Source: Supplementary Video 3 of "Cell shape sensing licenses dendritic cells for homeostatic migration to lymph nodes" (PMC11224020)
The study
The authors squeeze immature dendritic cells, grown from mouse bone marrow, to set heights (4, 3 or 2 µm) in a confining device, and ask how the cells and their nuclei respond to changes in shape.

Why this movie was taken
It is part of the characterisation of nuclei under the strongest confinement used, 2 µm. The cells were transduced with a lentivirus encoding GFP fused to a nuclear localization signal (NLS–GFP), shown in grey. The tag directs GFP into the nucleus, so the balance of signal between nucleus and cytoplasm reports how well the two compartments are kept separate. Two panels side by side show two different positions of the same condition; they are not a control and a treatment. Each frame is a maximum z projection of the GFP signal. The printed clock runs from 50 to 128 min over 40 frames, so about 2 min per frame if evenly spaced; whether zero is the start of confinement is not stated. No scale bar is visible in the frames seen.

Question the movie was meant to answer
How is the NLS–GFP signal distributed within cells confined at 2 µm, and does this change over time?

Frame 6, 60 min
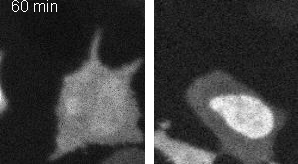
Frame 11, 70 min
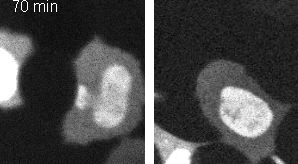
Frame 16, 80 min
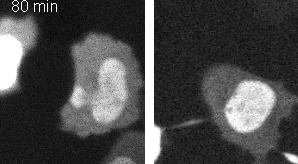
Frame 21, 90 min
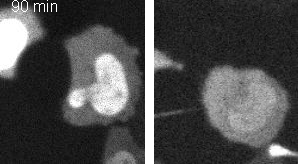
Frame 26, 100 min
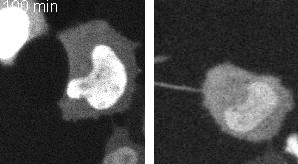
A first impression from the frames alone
The nucleus appears to shrink at rupture and to widen again as the reporter is re-imported, with the lobe reabsorbed during refilling. Frames: the main body is broad through 56 min. When its outline returns at 62-70 min it is a visibly narrower bar, and it becomes broad again by about 90-106 min as NLS-GFP refills. The lobe's neck shortens and widens over the later part of the same period. Knowledge: nuclear volume depends partly on the colloid osmotic pressure of proteins retained in the nucleus. Inference: a rupture may vent protein and fluid, deflating the nucleus and giving slack envelope; re-import would re-inflate it and could pull the lobe back in. That would link repair to shape recovery, whereas the notes attribute the lobe's return to shifting outside forces. Rotation, a change in cell spreading, or a low-contrast outline could mimic the area change.

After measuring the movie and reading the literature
Squeezed nuclei look smaller after bursting, then widen
In two of three nuclear bursts, one in each of two strongly flattened immune cells, the nucleus's outline came back 11-17% smaller and later widened; the movie does not show that refilling with protein causes the widening.

Dendritic cells flattened to 2 um often burst the nuclear envelope, spill NLS-GFP into the cytoplasm, then reseal and take it back. The first reader saw the nucleus return narrower and later widen.

What cannot be tested here comes first: there is no z view, no DNA or lamin outline and no import block, so volume and cause are inferred. Only two cells and three ruptures are available.

The narrowing was seen in 2 of 3 ruptures. In the first cell the outline, lobe included, went from 2159 px to 1929 then 1873 px, 11-13% less. The body also lengthened as it narrowed, so the 'narrow bar' overstates the loss. In the second cell the nucleus lost about 15%. Redrawing each pre-rupture nucleus at post-rupture contrast returned its true size within 0.5%, so faint edges are not to blame.

Against a general rule: the first cell's second rupture gave only -4%, inside baseline, and the second cell shrank as a whole and its nucleus had begun contracting before it leaked. Only 1 of 3 ruptures thus shows shrinkage of the nucleus alone; there the cell outline grew by 4%.

The link to refilling does not hold up. Area and nuclear GFP both rise after each rupture (rho 0.90-0.95), but once the shared time trend is removed the link is negative in one refill and not significant in the other two; step-by-step changes show none in any of the three. The first cell was already widening before it burst and ended larger than it started. Steady spreading, which the paper describes, fits at least as well.

The lobe was not pulled in by the first refill. It shrank from 306 to 245 px and its neck faded, beside a dark rounded region that dents the cell edge. It merged only in frames 18-27. Changing outside force is the better guess.

I keep a narrow claim: partial deflation at the first cell's first rupture is the best reading (about 50%), with a taller or refolded nucleus the main rival. Import-driven re-inflation is about 20%.

Fig. 2h appears to show the same event but counts only ruptures; Fig. 2g plots area by height. Fig. 4 and Extended Data Fig. 1 do not address it. The nearest paper opened, PMC11208511, found smaller nuclei after rupture-inducing constriction in populations. What remains new is the time course in single nuclei: a modest new case of a known kind.

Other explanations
1. Low-contrast or threshold artefact: rejected for both cells by redrawn-contrast controls and threshold checks. Under 3%.
2. Shape change without volume loss (taller, tilted or folded nucleus): no z data; body elongation is real. About 30%.
3. Whole-cell contraction or local roof lift: contradicted in cell 1 (cell area +4%), about 10%; fits cell 2 (cell -11 to -14%, nucleus -15%), about 50%.
4. Pre-rupture squeezing that causes both shrinkage and rupture: seen in cell 2 (area -10%, intensity 210 to 224 before the leak), not in cell 1 (area steady to frame 5). About 20% as contributor.
5. Re-widening is steady spreading under confinement, not import: cell 1 widened about 8 px/min before rupture (only 4 frames), it overshoots, and detrended area does not follow N/C in any of 3 refills. Against: cell 2 widened at only 2 px/min beforehand. About 60%.
6. Lobe return from changing outside force: a dark, non-fluorescent rounded region dents the cell edge beside the lobe from about frame 8. About 60%; not shown.

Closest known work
Nearest: PMC11208511 (opened). Breast cells forced through 5 um constrictions, about 95% of which ruptured, had smaller nuclear and cytoplasmic area afterwards. Same sign; but population snapshots after transit. Left as new: time-resolved outline of a single nucleus before and after the leak and through refilling, in a dendritic cell.
PMC9410708 (opened): nuclear size set by colloid osmotic pressure in fission yeast; no rupture result in the passages read.
PMC12356907 (opened): import lowers nuclear density in Xenopus extract; no rupture.
PMC13419497 (opened): colloid osmotic control in fission yeast; no rupture result found.
PMC13761373 (opened): NLS-GFP tracking of blebs that rupture repeatedly; about half reabsorbed before mitosis, so lobe return is known; no area-against-refill analysis found.
PMC12933115 (opened): confinement pressure squeezes nucleoplasm and chromatin into blebs; no shrinkage and recovery found.
PMC5896979, PMC12583611 (opened): rupture tracking or repair; no nuclear area result found.

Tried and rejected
The link between refilling and widening was tested by detrending and by stepwise changes and failed in 3 of 3 refills. The first segmentation cut the nucleus in frames 1-5 and was replaced. Masks in frames 6 and 18-22 (no contrast) and cell 1 frames 38-40 (cut by my mask) were not used. No duplicate frames; background rose only from 24 to 27 grey levels. Total GFP was roughly stable across cell 2's rupture (630 before, 604-628 after) but rose about 7-12% in cell 1 between frame 4 and frames 7-9; with a maximum projection it cannot settle volume. Videos 2 and 4 cannot serve as rupture controls. The search limit ended the literature search; paywalled work was not reachable.

